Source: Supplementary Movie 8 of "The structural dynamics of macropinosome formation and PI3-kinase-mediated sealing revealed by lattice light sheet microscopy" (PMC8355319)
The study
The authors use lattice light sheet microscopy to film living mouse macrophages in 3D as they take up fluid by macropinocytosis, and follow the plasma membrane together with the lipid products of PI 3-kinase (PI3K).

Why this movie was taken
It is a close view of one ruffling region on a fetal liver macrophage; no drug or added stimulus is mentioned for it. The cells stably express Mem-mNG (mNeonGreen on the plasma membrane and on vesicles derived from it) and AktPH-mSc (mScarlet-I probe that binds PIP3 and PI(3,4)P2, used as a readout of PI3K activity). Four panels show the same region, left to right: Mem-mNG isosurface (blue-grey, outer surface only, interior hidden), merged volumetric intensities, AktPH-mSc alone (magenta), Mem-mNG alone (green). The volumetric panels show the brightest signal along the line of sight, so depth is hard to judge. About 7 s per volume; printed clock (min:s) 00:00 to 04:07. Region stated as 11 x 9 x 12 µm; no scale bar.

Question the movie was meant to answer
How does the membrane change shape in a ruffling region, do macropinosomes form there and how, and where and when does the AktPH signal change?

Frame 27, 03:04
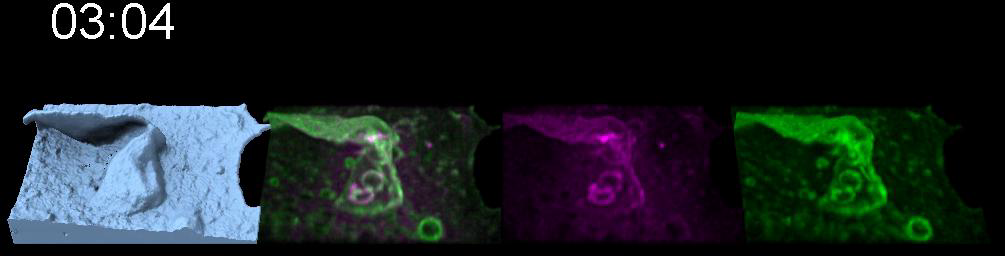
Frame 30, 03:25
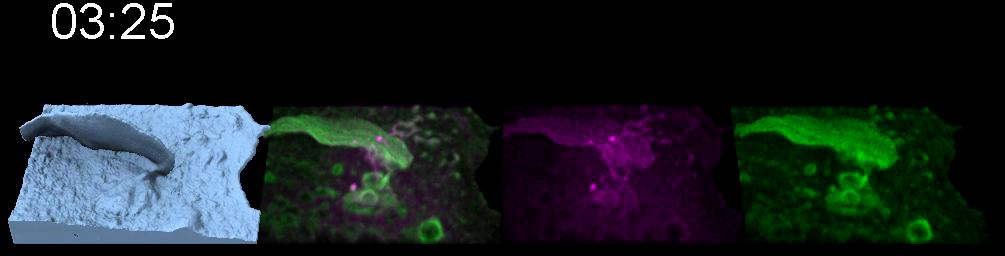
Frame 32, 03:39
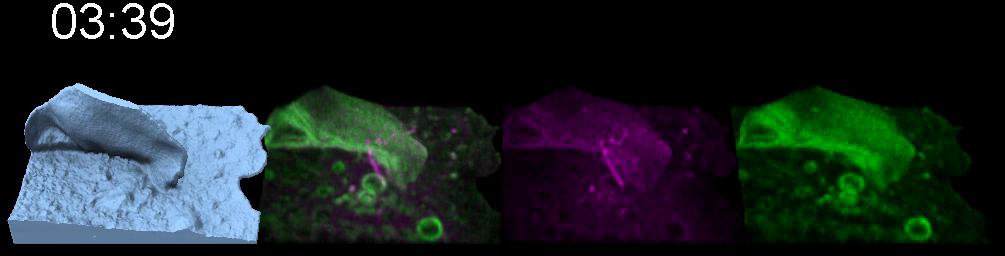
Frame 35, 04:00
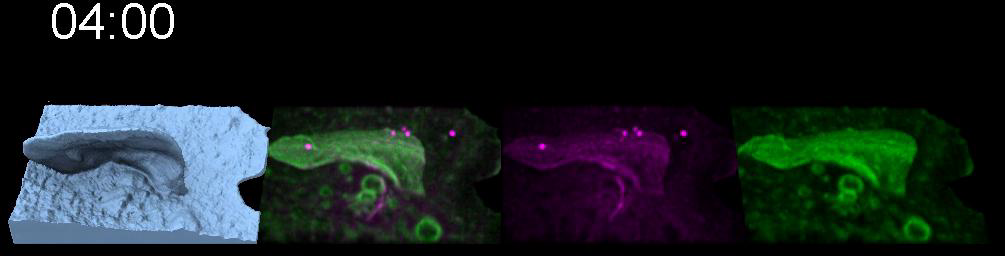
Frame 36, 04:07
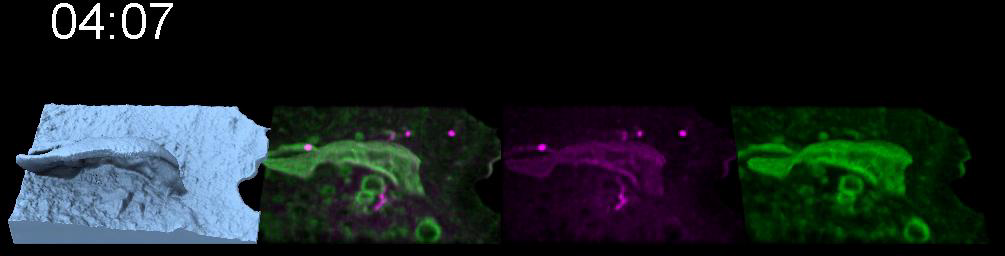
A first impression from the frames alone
An AktPH-rich rod appears, hooks, bends and kinks next to a vesicle that has lost its AktPH rim. Seen: a thin AktPH line at 03:32 is a straight bright rod at 03:39, has a hooked upper end at 03:46, is an arc by 04:00 and a short jagged body by 04:07. Mem-mNG does not brighten to match, and the nearby ring's rim is almost AktPH-free. Known: endosomes and macropinosomes can send out recycling tubules. Inference: a flexible tubule may keep or regain PI3K lipids separately from the vesicle body, so lipids could be sorted into a tubule as well as broken down in place. A narrow fold or crease at the foot of the sheet would look similar, and contact with the ring is unproven.

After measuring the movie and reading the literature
Thin PI3K-probe-rich rods appear beside faded macropinosomes
In two recordings of living macrophages, three times in all, a thin rod about 2-4 µm long that was rich in a PI3K-lipid probe but poor in a membrane marker appeared briefly near fluid-filled vesicles whose own rims had little of the probe.

Three tests that this reading needs could not be run: reslicing the volumes to show the rod lies inside the cell, a marker to separate a tubule from a lysosome, and a search of the PI3K-inhibitor movie. What follows is about shape and brightness in projections.

Late in this movie a collapsing ruffle leaves two membrane rings under the foot of a new sheet. The rings, AktPH-bright at 03:04, have nearly lost the probe by 03:32. Beside them a thin AktPH line appears, straightens, hooks, bends and shortens over about 40 s. Its contrast is 48-92 grey levels; the same path placed at random gives 5.6 at the 95th percentile, though that null was not optimised as the real path was. Mem-mNG follows it only weakly: near zero to 17 in its own panel, but 15-41 in the merged panel. Poor, then, not absent.

A crease of the sheet was the first reader's main worry. The sheet foot is a built-in control: its AktPH/Mem contrast is 0.7-0.8, the rod's 1.9-6.1, in display units. The rod is clear of the sheet in frames 35-36.

Two more events bring the count to three in two recordings. Movie 5 is the same cell; later, with no sheet over it, a kinked line about 4 µm long appears, AktPH-rich and Mem-poor in frames 36-37, too weak to rely on afterwards. In Movie 3 a compact AktPH-bright body beside a macropinosome gives way to a rod about 3 µm long that shrinks to a spot about 40 s later, with no ruffle there. Three other movies, only sampled, showed none.

An internal AktPH-rich tubule is the best explanation, at about 55%. That it grows from a small young macropinosome rests on one event of three. That the faded ring sorts its own lipids into it is not shown. A tubular lysosome holding mScarlet is the strongest rival. In Movie 5 the rod is followed by an irregular cluster, which a simple tubule does not explain.

The paper mentions tubulation in Movie 3 but not its lipid state in the passages read; Figs 3 and 4 miss these times. Fig. 2, from Movie 3, and the Supplementary Information were not opened. The nearest opened paper describes Rab10 tubules from cups that are low in Akt-PH and independent of PI3K. What remains new is the AktPH-rich state, so I call it a new case of a known kind.

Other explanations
1. Tubular lysosome or other compartment holding acid-stable mScarlet instead of lipid-bound probe, about 18%. For: Mem-poor, and magenta-only dots lie nearby. Against: in Movie 3 it follows an AktPH-bright body beside a young macropinosome and fades in about 40 s. Untested; no lysosome marker.
2. Fold or crease at the foot of the sheet, about 12%. For: in frames 30-34 the rod overlaps the sheet base. Against: the sheet foot is at least as strong in Mem-mNG as in AktPH, the rod is not; the rod is clear of the sheet in frames 35-36; no sheet covers the rods in Movies 5 and 3.
3. AktPH-rich strip or groove of plasma membrane, about 10%. For: depth unknown; isosurface shading beside the Movie 5 line was unstable, up to 28.9 at one offset in frame 40. Against: no matching relief by eye in Movies 8 and 5.
4. Rendering, registration or compression artefact, or another cause, about 5%. Against: both panels, at least six volumes, two recordings.

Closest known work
PMC8203412 (opened, passages), nearest: long Rab10-positive tubules from unclosed macropinocytic cups in RAW264 macrophages. Same: tubules from macropinocytic structures. Differs: their premacropinosomes carry little Akt-PH and form without PI3K. What is left as new: tubes that are rich in AktPH and poor in the membrane marker.
PMC8355319 (source, opened): mentions tubulation in Movie 3 without its lipid state.
PMC8325962 (abstract opening only): JIP4 and Phafin2 promote recycling tubules on macropinosomes through PtdIns3P, another lipid.
PMC9630563 (abstract opening only): macropinosomes break into tubules and vesicles in immune cells.
PMC2576169 (abstract opening only): SNX5 on new macropinosomes.

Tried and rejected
Fixed panel offsets gave misleading single-channel contrasts because panels are drawn in perspective; replaced by local registration. Counting the first rod in Movie 5 as a repeat was rejected, because the footage overlaps Movie 8. After the overlap the rod shrinks to a blob (Movie 5 frames 12-13) and an irregular AktPH-rich cluster appears near the ring (frames 14-20); identity with the rod is unclear, and a cluster is not what a simple recycling tubule predicts. An automatic ridge count was discarded because box lines and bright clusters triggered it, and in Movies 8 and 5 it also picked up ruffle and ring segments, so it does not pick out these rods. Movie 5 registration in the green panel was poorer (r 0.56-0.66), and its frame 38-40 traces are not relied on.

